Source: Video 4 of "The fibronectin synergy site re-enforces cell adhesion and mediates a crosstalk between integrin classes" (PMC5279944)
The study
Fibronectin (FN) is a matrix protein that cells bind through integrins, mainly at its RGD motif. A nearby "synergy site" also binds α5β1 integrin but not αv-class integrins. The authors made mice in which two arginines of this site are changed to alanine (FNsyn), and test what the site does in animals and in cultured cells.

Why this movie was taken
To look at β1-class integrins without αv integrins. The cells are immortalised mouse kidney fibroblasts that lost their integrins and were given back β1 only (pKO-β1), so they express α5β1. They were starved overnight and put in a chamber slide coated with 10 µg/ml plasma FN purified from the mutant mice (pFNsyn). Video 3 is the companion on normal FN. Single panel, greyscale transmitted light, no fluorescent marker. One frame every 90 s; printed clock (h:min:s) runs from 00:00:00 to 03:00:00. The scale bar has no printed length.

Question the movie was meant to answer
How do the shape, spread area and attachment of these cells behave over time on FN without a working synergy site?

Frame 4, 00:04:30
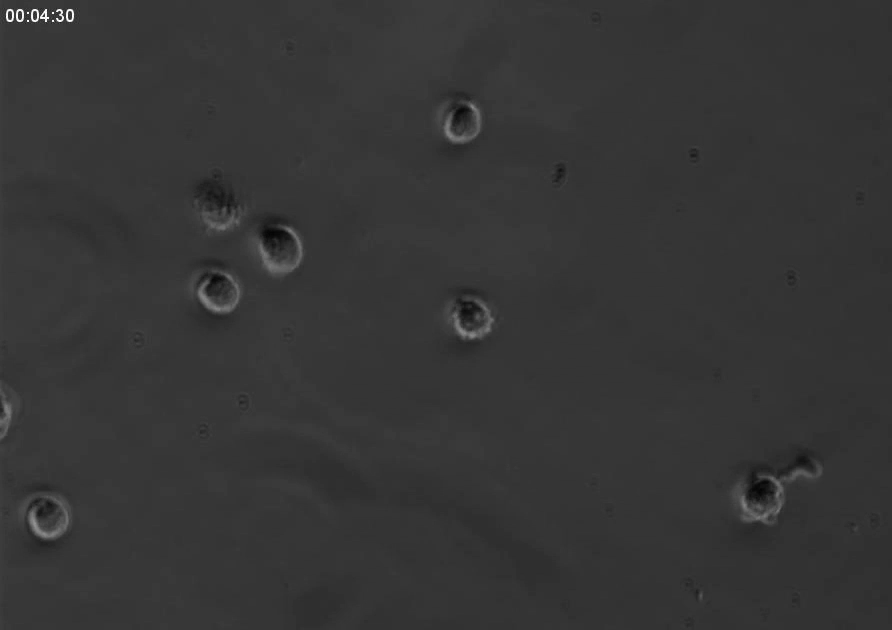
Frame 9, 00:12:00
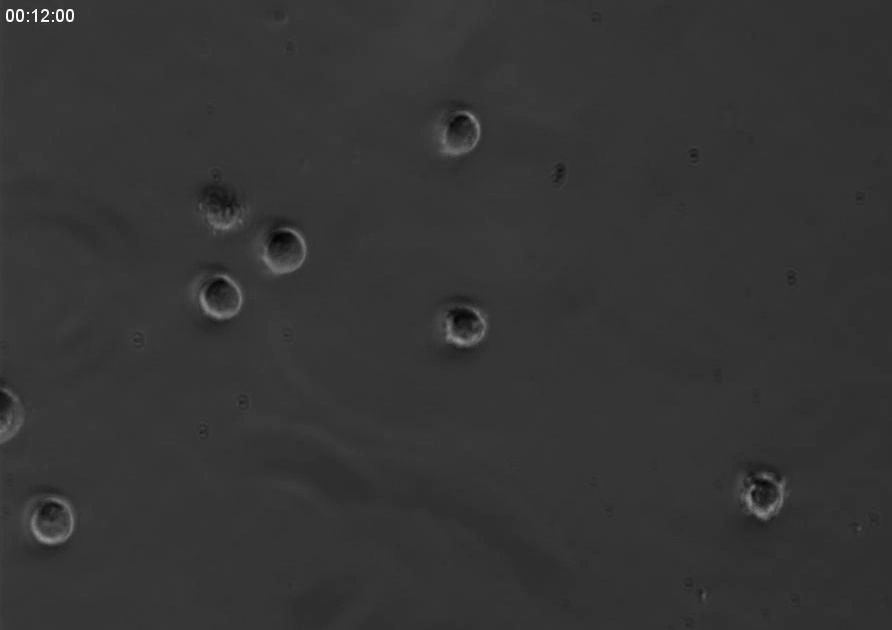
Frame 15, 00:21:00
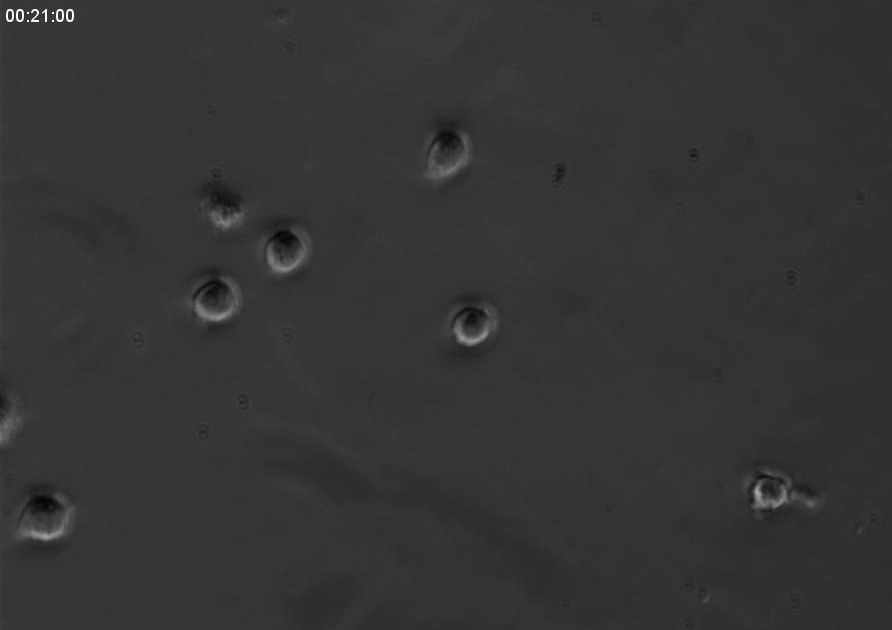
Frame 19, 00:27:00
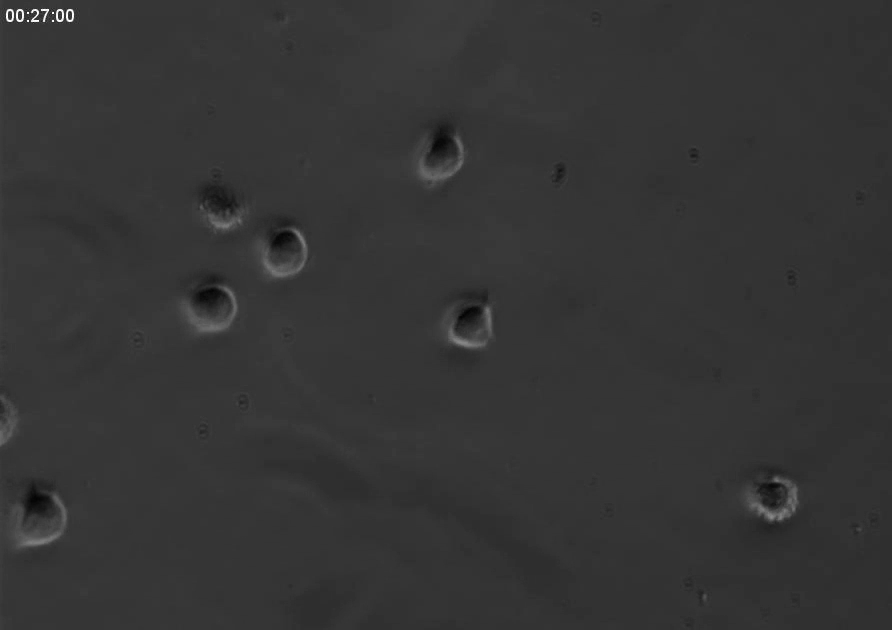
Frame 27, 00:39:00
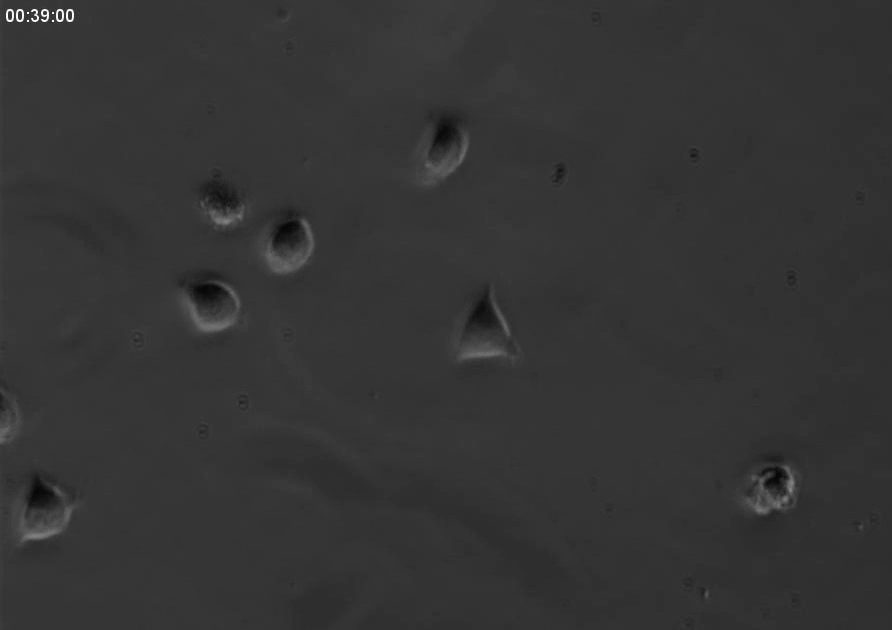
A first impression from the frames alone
Three cells pass through the same order at very different times: knobbly or scalloped surface, then smooth rounding, then anchored polarisation. Seen: the central cell is scalloped at 04:30-12:00, smooth and round by 19:30-21:00, and has projections at 25:30. The upper paired cell is scalloped at 55:30, smooth with one tip at 01:01:30 and two-pronged at 01:04:30. The isolated cell is knobbly for about an hour, loses most knobs by 01:04:30-01:09 and is a two-pointed teardrop by 01:15. The start differs by almost an hour, yet the step from quiet surface to corner takes only minutes each time. Inference: quieting of the cortex may be the gate for productive RGD-only adhesion, because blebbing cortex and adhesion-coupled actin compete. The delay on the mutant fibronectin would then be time spent in the blebbing state, not a slower spreading machine. The notes treat these cells separately and do not name this shared order.

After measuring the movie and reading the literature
Surface blebbing is no general gate for spreading
Two of six spreading cells stopped bubbling minutes before taking shape, but one had corners before it bubbled, three took 17 to 35 minutes to form a corner without a clear bubbling phase, and cells on normal fibronectin bubble too, so bubbling does not explain the delay in these movies.

First, what is missing: no test here separates cause from order. That needs an adhesion marker or drugs. Event times were judged by eye, not blind.

The reader proposed that three fibroblasts on fibronectin lacking its synergy site share one order (bubbly, smooth, cornered) and that the delay is time spent bubbling. The order holds for the first corner in 2 of 3 named cells, or 2 of the 6 spreading cells fully in view.

The central cell is scalloped at frames 4-10, smooth at 13-17 and pointed at 17-18; its rim score falls from 2.2 to 0.5 by frame 12, though a small optical step at frames 9-10 may contribute. The isolated cell is knobbly for over an hour, quiets at 46-47 and has points at 48-49.

The upper paired cell breaks the order. It has a corner by frames 22-24 and a second at 28-35, apart from slight roughness at 31-32, and scallops clearly only at 36-39 while its neighbours stay smooth. Its last step, scalloped to smooth to elongated, is as the reader said.

Three omitted cells, viewed in every frame, show no sustained scalloping before their first corner, at about 17-35 minutes. One counter-value: the top cell is blotchy at frame 9, with a score of 1.68.

On normal fibronectin (Video 3), three of six spreading cells spread by frames 5-9 with no blebbing seen at coarse sampling. So cells without a clear blebbing phase are still later on the mutant protein: three cells against three, one movie each. The other three bleb after spreading: one while elongated and cornered, two retracting into long blebbing and then respreading. One of these was also scalloped before first spreading, and its respreading follows quieting, as a gate would predict, although protrusion begins while it is still rough.

The source paper shows reduced spreading in Figure 4 and stills in its supplement, without scoring blebs. Early blebbing then spreading on plasma fibronectin is published for mouse fibroblasts (PMC2581916), and several cell types attach when blebbing stops (PMC6414319).

Conclusion, for these movies only: quieting before a first corner is seen in two cells and is familiar. It is not required before a corner in every cell, and blebbing does not explain the delay in three of six. Weak adhesion causing both is my preferred mechanism, but untested; a causal part in some cells is not excluded.

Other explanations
1) Quieting is a causal gate and blebbing time equals the delay. For: 2 of 6 first corners; upper paired cell's final step; respreading Video 3 cells; FAK inhibition prolongs blebbing and inhibits attachment in hESC (PMC6414319). Against: 1 of 6 cornered first, 3 of 6 were late with no sustained blebbing, elongated cornered cell blebs on normal FN, and one cell protrudes while rough (frames 61-62). General gate 5%; a causal part in some cells, such as the isolated one, 25%, not excluded.
2) Weak or partly released adhesion causes both blebbing and delay (a specific form of the best explanation). For: upper paired cell's left corner withdraws as it scallops; Video 3 cells retract, bleb, respread. Against: no adhesion marker; the isolated cell blebs from the start. 50%.
3) Focus artefact for the scalloping. For: optical step at frames 9-10. Against: single-cell onset at 36, knobs outside the outline. 5%.
4) Isolated cell stressed by detachment, then recovers. For: large blebs from the start. Against: spreads later. 20% for that cell.

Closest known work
Nearest: PMC2581916 (opened, passages): mouse embryonic fibroblasts on 10 ug/ml plasma FN go from an early blebbing phase to continuous spreading; Rho-kinase inhibition removes the blebs and the phase becomes filopodial; anisotropic spreaders lack the distinct phases. Differs: normal human FN, isotropic spreading.
PMC6414319 (opened, passages): hESC, mEF, mESC and prostate cancer cells bleb before attachment, and attached and spread when they stopped; blebbing is called an attachment bottleneck. Same idea as the proposed gate; differs in substrate and cells.
PMC6310885 (opened by word search only): blebbing in fibroblasts with altered microtubules; myosin inhibitors do not speed spreading of normal Vero cells.
Left as new: only that two cells on synergy-mutant FN also follow the known order.

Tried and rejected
Not runnable: the causal test (ending blebbing early, or following adhesions) needs new experiments; corner and roughness times were not blind-scored. Plain texture score follows an optical step and missed the upper paired cell's scalloping. Rim jaggedness separates most eye-clear round stages, but rises with elongation and had one unexplained lull (isolated, frame 34) and one high value in a cell called unscalloped (top, frame 9). The granular cell's score falls from 2.6 to about 1 without spreading; its state is unclear, and as a rough cell that never spreads it could also be read for a gate. Spread areas in Videos 3 and 4 were not compared, as contrast differs.

